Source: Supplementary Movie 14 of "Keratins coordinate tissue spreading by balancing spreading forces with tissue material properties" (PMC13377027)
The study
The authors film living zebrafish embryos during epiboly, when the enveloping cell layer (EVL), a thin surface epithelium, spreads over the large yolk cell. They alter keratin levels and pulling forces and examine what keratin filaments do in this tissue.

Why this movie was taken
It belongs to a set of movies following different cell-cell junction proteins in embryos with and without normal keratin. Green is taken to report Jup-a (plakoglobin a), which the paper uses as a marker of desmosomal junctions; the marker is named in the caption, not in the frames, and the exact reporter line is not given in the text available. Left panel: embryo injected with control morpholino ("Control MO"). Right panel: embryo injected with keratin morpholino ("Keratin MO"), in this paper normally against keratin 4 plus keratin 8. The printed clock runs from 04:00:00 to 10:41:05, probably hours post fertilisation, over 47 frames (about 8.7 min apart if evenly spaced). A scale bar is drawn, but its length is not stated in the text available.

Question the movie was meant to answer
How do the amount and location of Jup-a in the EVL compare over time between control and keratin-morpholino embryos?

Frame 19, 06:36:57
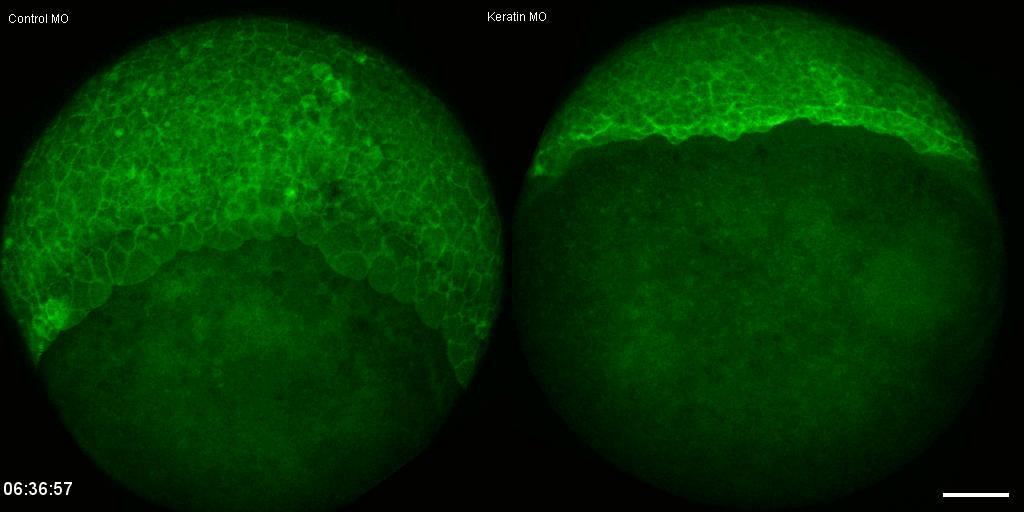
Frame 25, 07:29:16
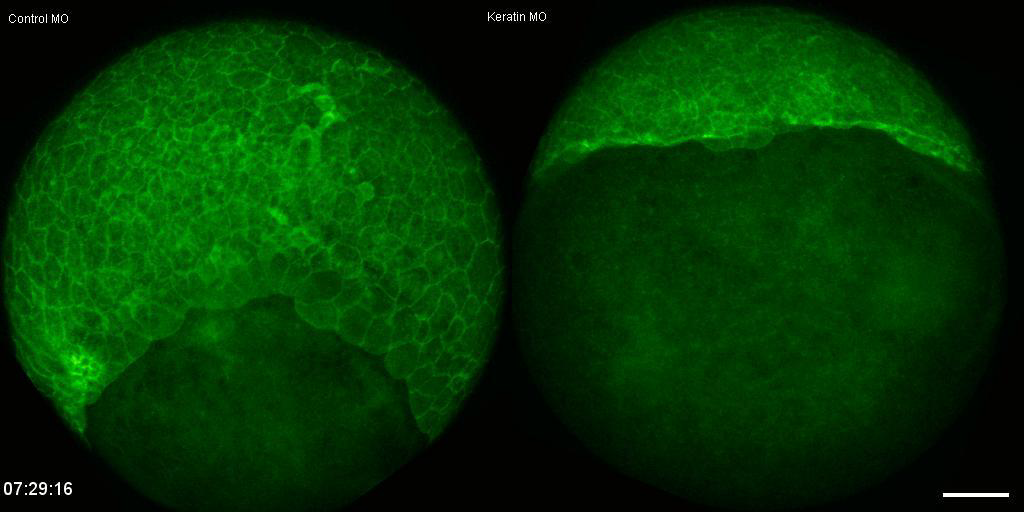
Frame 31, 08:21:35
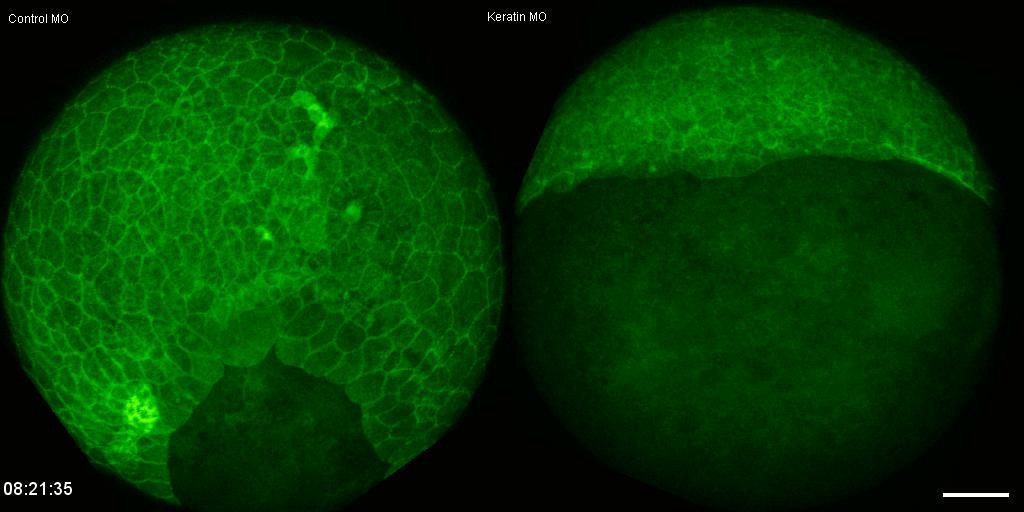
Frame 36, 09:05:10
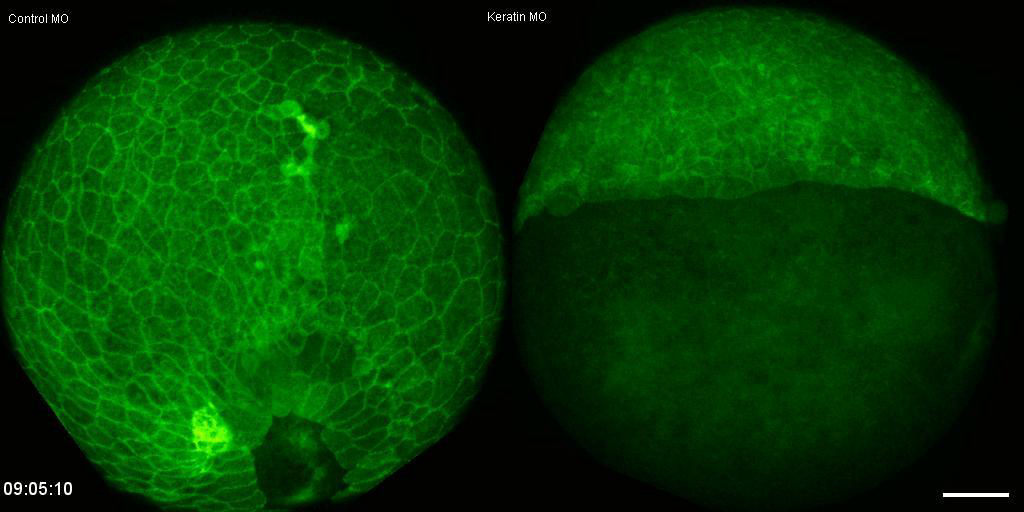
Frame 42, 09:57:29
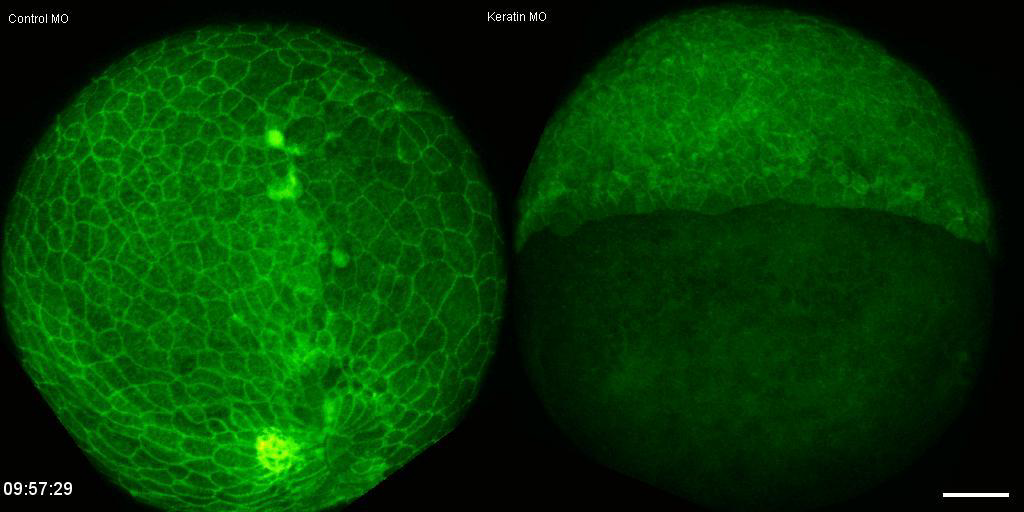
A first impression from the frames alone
Only the control gains a second, tissue-wide phase of sharp Jup-a outlines. Seen: both embryos first show strong Jup-a near the margin. The control then develops crisp outlines across flanks and animal side, clearly by 07:20–09:05. The morphant shows clear polygons in several rows at 04:00–04:43, loses most of that contrast by about 06:00, and never regains crisp outlines, even when its spreading is fastest. Known: EVL desmosomes mature during epiboly. Inference: early outlines may be adherens-junction or immature pools, and keratin may be needed for a later desmosomal pool. Thinning of deep cells sharpens the control outlines, and bleaching or morphant ill-health could mimic the loss.

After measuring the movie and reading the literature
Keratin-depleted embryo gains no tissue-wide junction outlines
In the one normal zebrafish embryo shown, the desmosome-linked protein Jup-a sharpens into outlines across the surface layer, while in the one keratin-depleted embryo it does not by the same clock time, a difference the authors already plot and whose cause (missing keratin or delayed development) this movie cannot settle.

The surface epithelium of the zebrafish embryo must hold together while it is pulled over the yolk. Here green marks Jup-a, a plaque protein shared by desmosomes and adherens junctions, in one control and one keratin-morphant embryo.

The key test came out against the causal reading. The leading row of surface cells is the place with least deep-cell overlap. At similar epiboly its outlines in the morphant are not weaker than in control: contrast is above the control median in 9 of 12 windows. Deep cells may intrude on this measure, and it is one embryo per arm.

The pattern by clock time is nevertheless there. In the control, outline contrast rises between frames 16-18 and 45-47 in 24 of 24 flank tiles. On the left flank outlines brighten from 120 to 144 while interiors stay steady; on the right flank interiors dim, so clearer view contributes. In the morphant, contrast near the margin is high early, falls by about frame 29, and then shows no gain: 13 of 30 cap tiles rise. Bleaching is a poor account, since yolk loses only about 12%.

The morphant is also far behind, ending where the control was near frame 17. At that position its cap is less sharp in 29 of 30 tiles, but the cap is a projection over labelled deep cells, and I could not separate layers by cell size. The cap and leading-row comparisons therefore disagree, and delay or deep-cell masking could explain much of the difference.

Nor is the effect specific to desmosomes: E-cadherin declines and Occludin-b fails to rise in 2 of 2 other junction movies, although the Occludin-b morphant panel is nearly blank.

The paper already has the result. Its text reports reduced junctional plakoglobin a before rupture, and Supplementary Fig 3E plots control rising and morphant flat, crossing near 6 hpf, in 6 and 5 embryos. The timing fits earlier electron microscopy: no desmosomes in this layer at the start of epiboly, mature ones by shield stage (PMC3268089). Lower plakoglobin after keratin loss is known in MCF7 cells (PMC7801129).

What remains is the idea of an early keratin-independent pool and a late keratin-dependent one. That is inference. It needs a membrane reference, EVL-only sections, desmoplakin labelling and a rescue scored on Jup-a at matched epiboly, none of which can be run here. I score it low.

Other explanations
1. Delay or poor health of the morphant (about 45%). For: its final margin matches the control near frame 17; leading-row outlines at similar epiboly are not weaker in 9 of 12 windows; three junction proteins change together. Against: cap contrast at matched position is lower in 29 of 30 tiles.
2. Optics and deep cells (about 15% as main cause, likely a contributor). For: the cap is a projection over labelled deep cells, the morphant cap stays bright, the right control flank dims inside cells, and the cap and leading-row comparisons disagree. Against: left-flank outlines brighten with steady interiors. The layer-size test was inconclusive.
3. Different transgene level or mosaicism between the two embryos (about 7%). For: patchy control with a saturated cluster. Against: group means in Supplementary Fig 3E.
4. Bleaching or display scaling (about 3%). Against: yolk loses only about 12% and saturation is low.
5. Early outlines as an adherens or immature pool: compatible with EM timing, untested here; not exclusive of the above.

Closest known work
PMC13377027 (source; passages and figures opened): same comparison, plotted by time in 6 and 5 embryos. Left over: spatial detail and the matched-epiboly check, which weakens the causal reading.
PMC3268089 (opened, passages): nearest independent work; desmosomes absent at the start of epiboly and mature at shield in zebrafish EVL; desmosomal cadherin knockdown reduces desmosomes and delays epiboly. No keratin loss or Jup-a imaging.
PMC7801129 (opened, passages): KRT19-null MCF7 cells have less plakoglobin and weaker adhesion, restored by K19. Same direction, different cells.
PMC7010626 (opened, passages): keratin anchorage accompanies desmosome stabilisation in HaCaT cells.
PMC9577410 (search listing only): cortical tension regulates desmosome morphogenesis.

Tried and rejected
Watershed junction-to-core ratio: rejected, yolk scored as high as tissue. Layer separation by outline spacing: inconclusive, 14-20 px nearly everywhere. Flattening along a traced margin: trace jumps, replaced by local windows. Bleaching and saturation as the cause: rejected. 'Never regains outlines' for the whole EVL: rejected for the leading row.

